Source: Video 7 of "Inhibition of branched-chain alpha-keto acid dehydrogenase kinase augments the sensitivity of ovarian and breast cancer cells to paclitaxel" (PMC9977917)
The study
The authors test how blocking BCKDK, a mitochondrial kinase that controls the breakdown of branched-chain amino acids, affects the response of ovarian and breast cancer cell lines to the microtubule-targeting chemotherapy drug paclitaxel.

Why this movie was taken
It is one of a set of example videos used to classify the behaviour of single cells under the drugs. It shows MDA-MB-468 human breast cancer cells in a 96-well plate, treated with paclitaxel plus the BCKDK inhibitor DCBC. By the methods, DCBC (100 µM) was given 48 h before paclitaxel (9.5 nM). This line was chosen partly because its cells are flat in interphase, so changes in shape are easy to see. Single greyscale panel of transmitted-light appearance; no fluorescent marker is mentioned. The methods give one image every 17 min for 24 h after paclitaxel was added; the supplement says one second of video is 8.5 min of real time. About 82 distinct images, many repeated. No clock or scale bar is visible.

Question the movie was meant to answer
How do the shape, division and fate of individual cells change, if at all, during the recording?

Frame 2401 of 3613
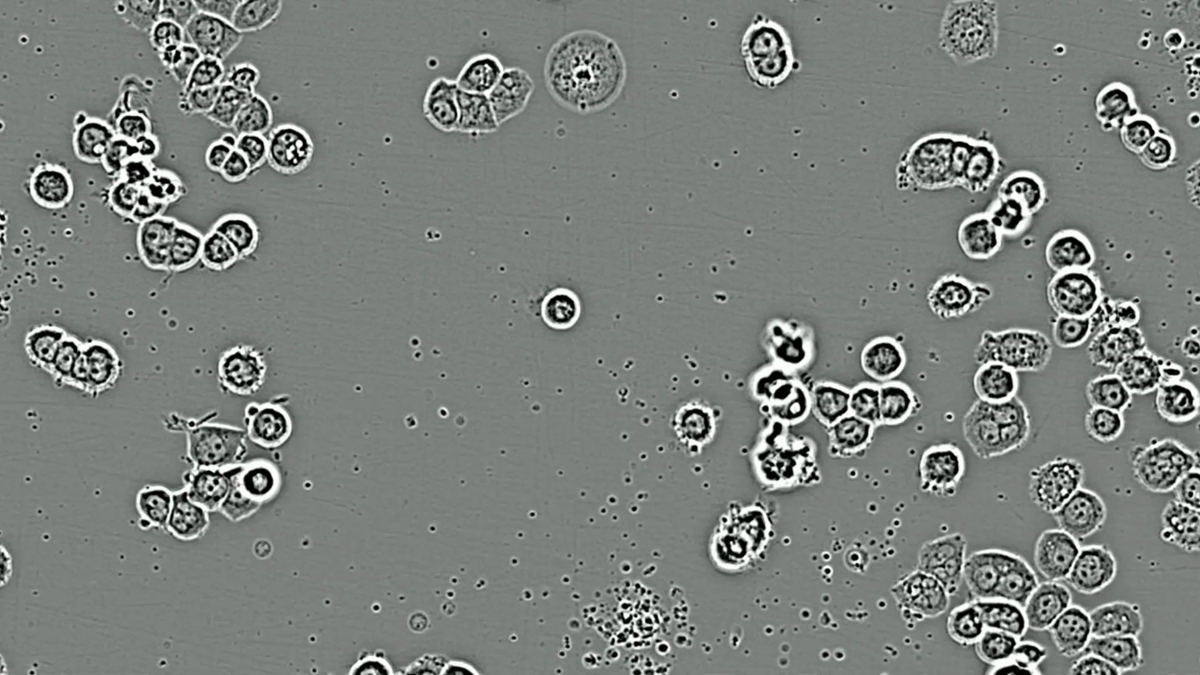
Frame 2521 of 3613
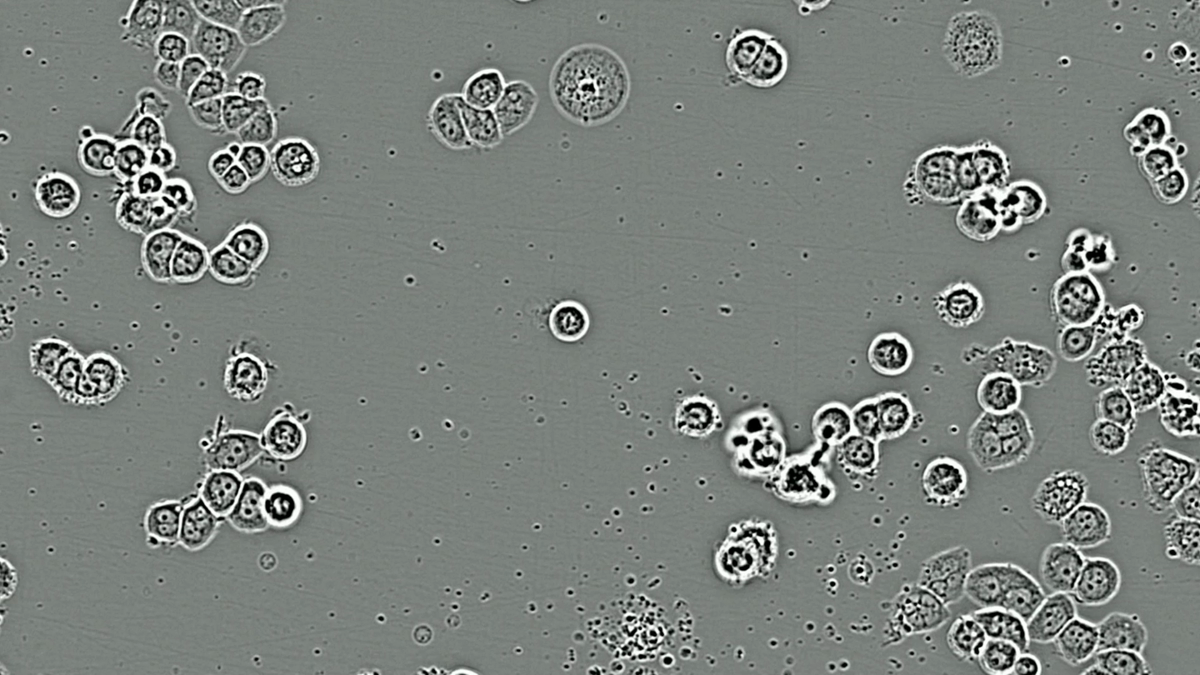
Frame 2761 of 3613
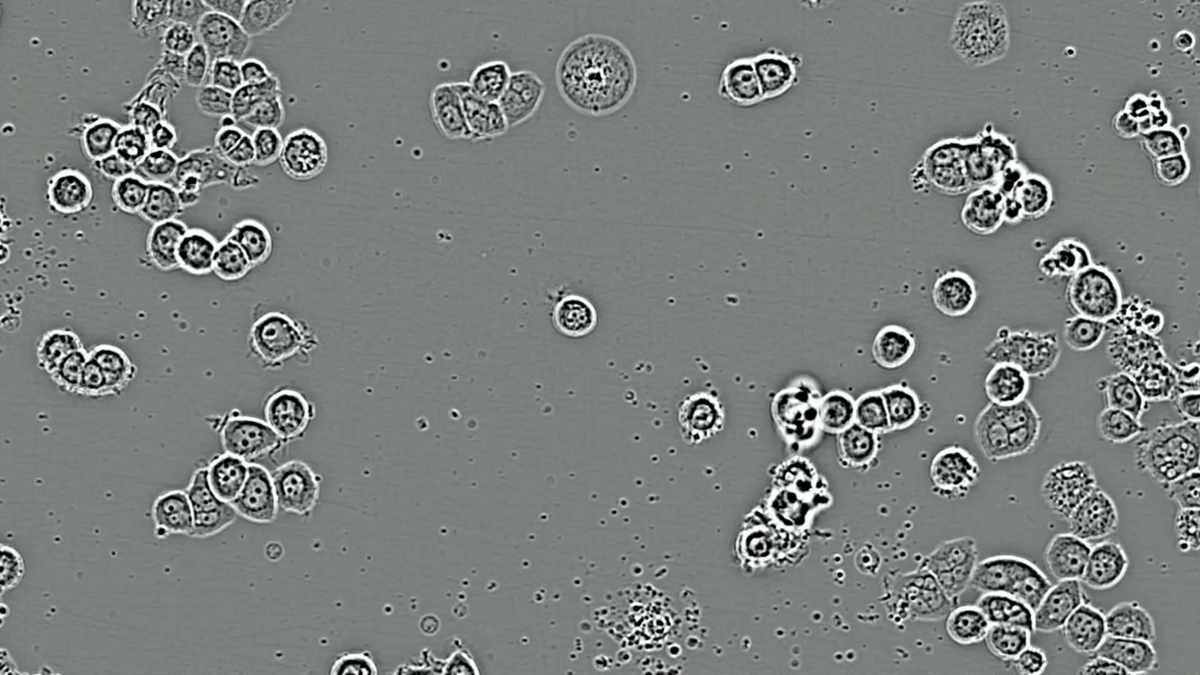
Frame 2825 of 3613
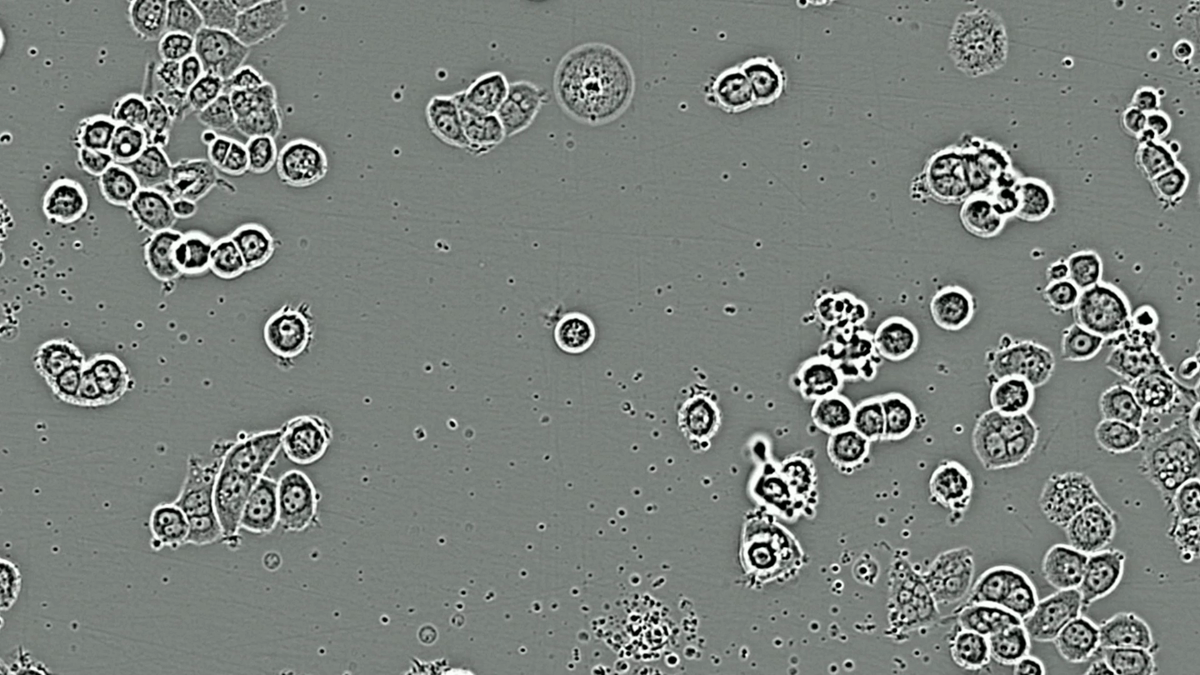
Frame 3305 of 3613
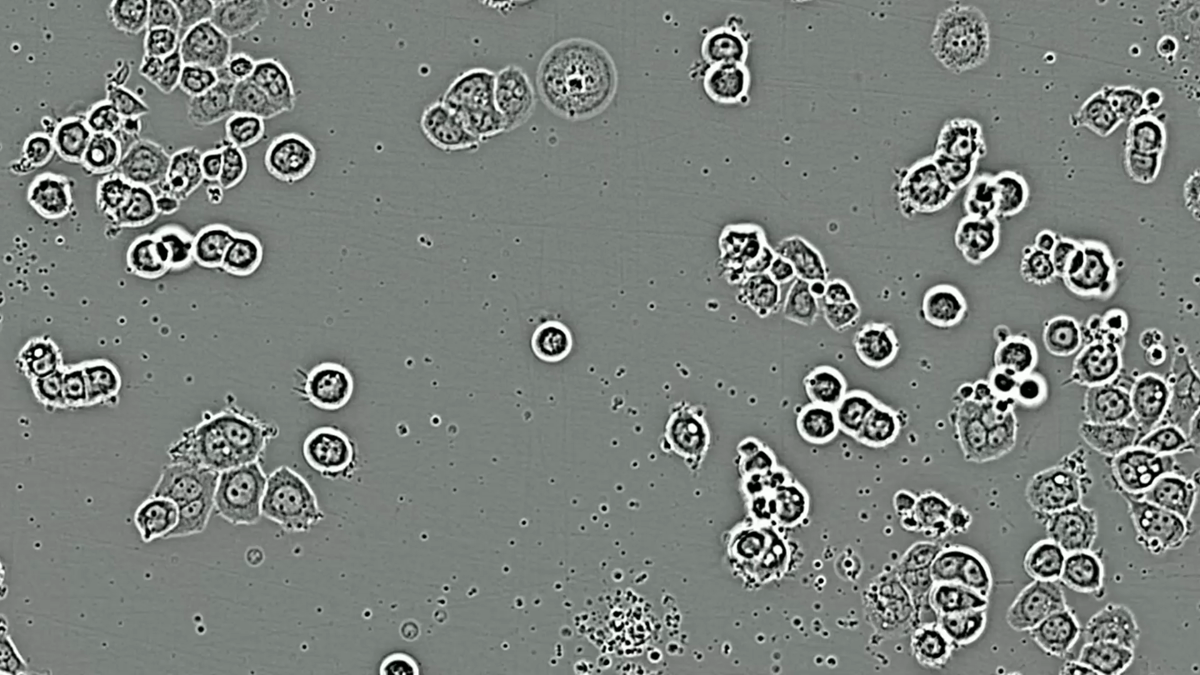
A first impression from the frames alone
A cell rounds, breaks into separate-looking spheres, draws together and re-spreads with several nuclei. Seen: the cell rounds and loses nucleoli near frame 2371-2401, stays round for almost 4 h, and becomes dense, smooth spheres by frames 3196-3305. It then draws back to one lobed body (3361), one rounded cell (3425) and a flat cell with several nuclei (3505-3609). Established: multipolar divisions can partly fail cytokinesis. Inference: the spheres were probably never fully separate and stayed joined by cytoplasm, so multiple furrows regressed together. A fragmented outline is then a reversible stage of mitotic exit, and end-point scoring at frame 3305 would have called this cell dead.

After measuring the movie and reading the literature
Drug-treated cell splits into balls, then rejoins
After about four hours rounded up, one cancer cell looked broken into balls for about an hour, then most of it pulled back together and flattened as one cell with about four nuclei, while a small piece nearby stayed separate.

What cannot be tested comes first: there is no chromatin, membrane or caspase marker and images are 17 min apart, so bridges between the spheres, true furrows, multipolar anaphase and absence of apoptosis are all inference.

What is seen, in one cell: through 24 consecutive images it rounds and loses its nucleoli at frame 2283, stays round about 4 h, and breaks into beads from frame 3123. At 3305 there are two large dark spheres and smaller pieces. It is one lobed body at 3361, one round cell at 3424, and one flat cell with about four nuclei-like compartments from 3487 to the end. Its two neighbours are recognisable throughout and no other cell enters, so a swap is unlikely. A small body stays separate, so the gathering was probably incomplete.

How often: of six beaded events followed in this movie, only this one returned to a single multinucleated cell. Three gave small separate living cells, one never recovered and one is unclear. None of five other movies showed the full sequence, two of them seen only at low magnification. One paclitaxel-only event went through beads to two living cells, so beading is not specific to DCBC.

The best reading is abnormal mitotic exit, with furrows or violent blebbing that mostly regressed. Timing, the multinucleated product and the living outcomes of other beaded cells support it. Against it, blob counts did not mark the bead stage and size could not be measured. Fusion after separation and recovery from apoptosis remain open.

The paper already reports cells that almost separate, revert to one cell and become multinucleate, and scores 2 of 100 such cells under this treatment. Fig. S7 shows fewer with DCBC plus paclitaxel than with paclitaxel alone. Fragmented cells are recorded as lysis without confirmatory evidence, and those bars do not return to flat. A beaded stage that reverses is not described in what I read. The point about scoring one frame is fair in principle, but the authors followed cells over time and nothing shows this cell was miscounted.

Elsewhere, electric fields give blebbing, ectopic furrows and coalescence into one binucleate cell, and low-dose microtubule drugs give multipolar anaphases with partial cytokinesis failure. The event is ordinary in kind. What remains new is one cell returning from an unusually death-like shape.

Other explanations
Within the best explanation: mitotic slippage with violent blebbing and no true furrows, roughly as likely as furrowing. Small beads at i52-54 fit blebbing; two large smooth spheres at i55 fit furrowing better. Outside it: 1) complete separation then cell-cell fusion (about 7%), not excluded at 17 min intervals. 2) Recovery from apoptosis (anastasis), about 8%: dense beads then recovery fit; timing and living outcomes of neighbouring beaded cells fit mitotic exit better; no caspase data. 3) Tracking swap (about 4%): both neighbours remain identifiable and no extra cell appears in 24 consecutive images. 4) Focus or display artefact (about 1%): the stage jumps (up to about 45 px) but the adjacent trinucleate cell stays sharp. Part of the dark smooth look of the spheres is probably optical, from cells standing above focus (inference).

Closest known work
Nearest: PMC9977917 (source, opened by passages): reversal from near-division to one multinucleate cell; differs in describing no many-beaded stage. PMC4444126 (opened by passages): tumour-treating fields give violent blebbing and ectopic furrows at metaphase exit, with furrow regression and 'rapid coalescence into a single binucleated cell', and multinucleated survivors; same shape logic, different agent, chromatin imaged. PMC10602348 (opened by passages): low-dose microtubule drugs give multipolar anaphases with frequent partial cytokinesis failure (4 or 5+ poles giving 2-3 daughters; under 10% fully successful); no bead-then-single-cell sequence in passages read. PMC3006339: word search for blebbing or morphology found nothing; abstract concerns slippage versus death. PMC6170572 and PMC10329692 (abstracts only): apoptosis reversal and recovery from profound blebbing, a rival. Left as new: one cell going from many beads back to one multinucleated cell under paclitaxel plus DCBC.

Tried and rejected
Circle fits to the rounded stage jumped onto neighbouring halos (radii 14-22 px, inconsistent centres): no size or volume claim. Dark-blob counts failed to separate bead from round stage: piece number rests on viewing. A first top-middle crop missed the cells, redone: lobed cells there became separate flat cells, not counted as beaded events because they overlap. The neighbour at x900,y470 breaks up at i50 and partly gathers by i54-60 but stays granular with attached pieces: unclear. A large swelling cell in the paclitaxel-only movie is a different behaviour. Searches found no paper with this exact sequence, but cover only titles and abstracts of open papers.

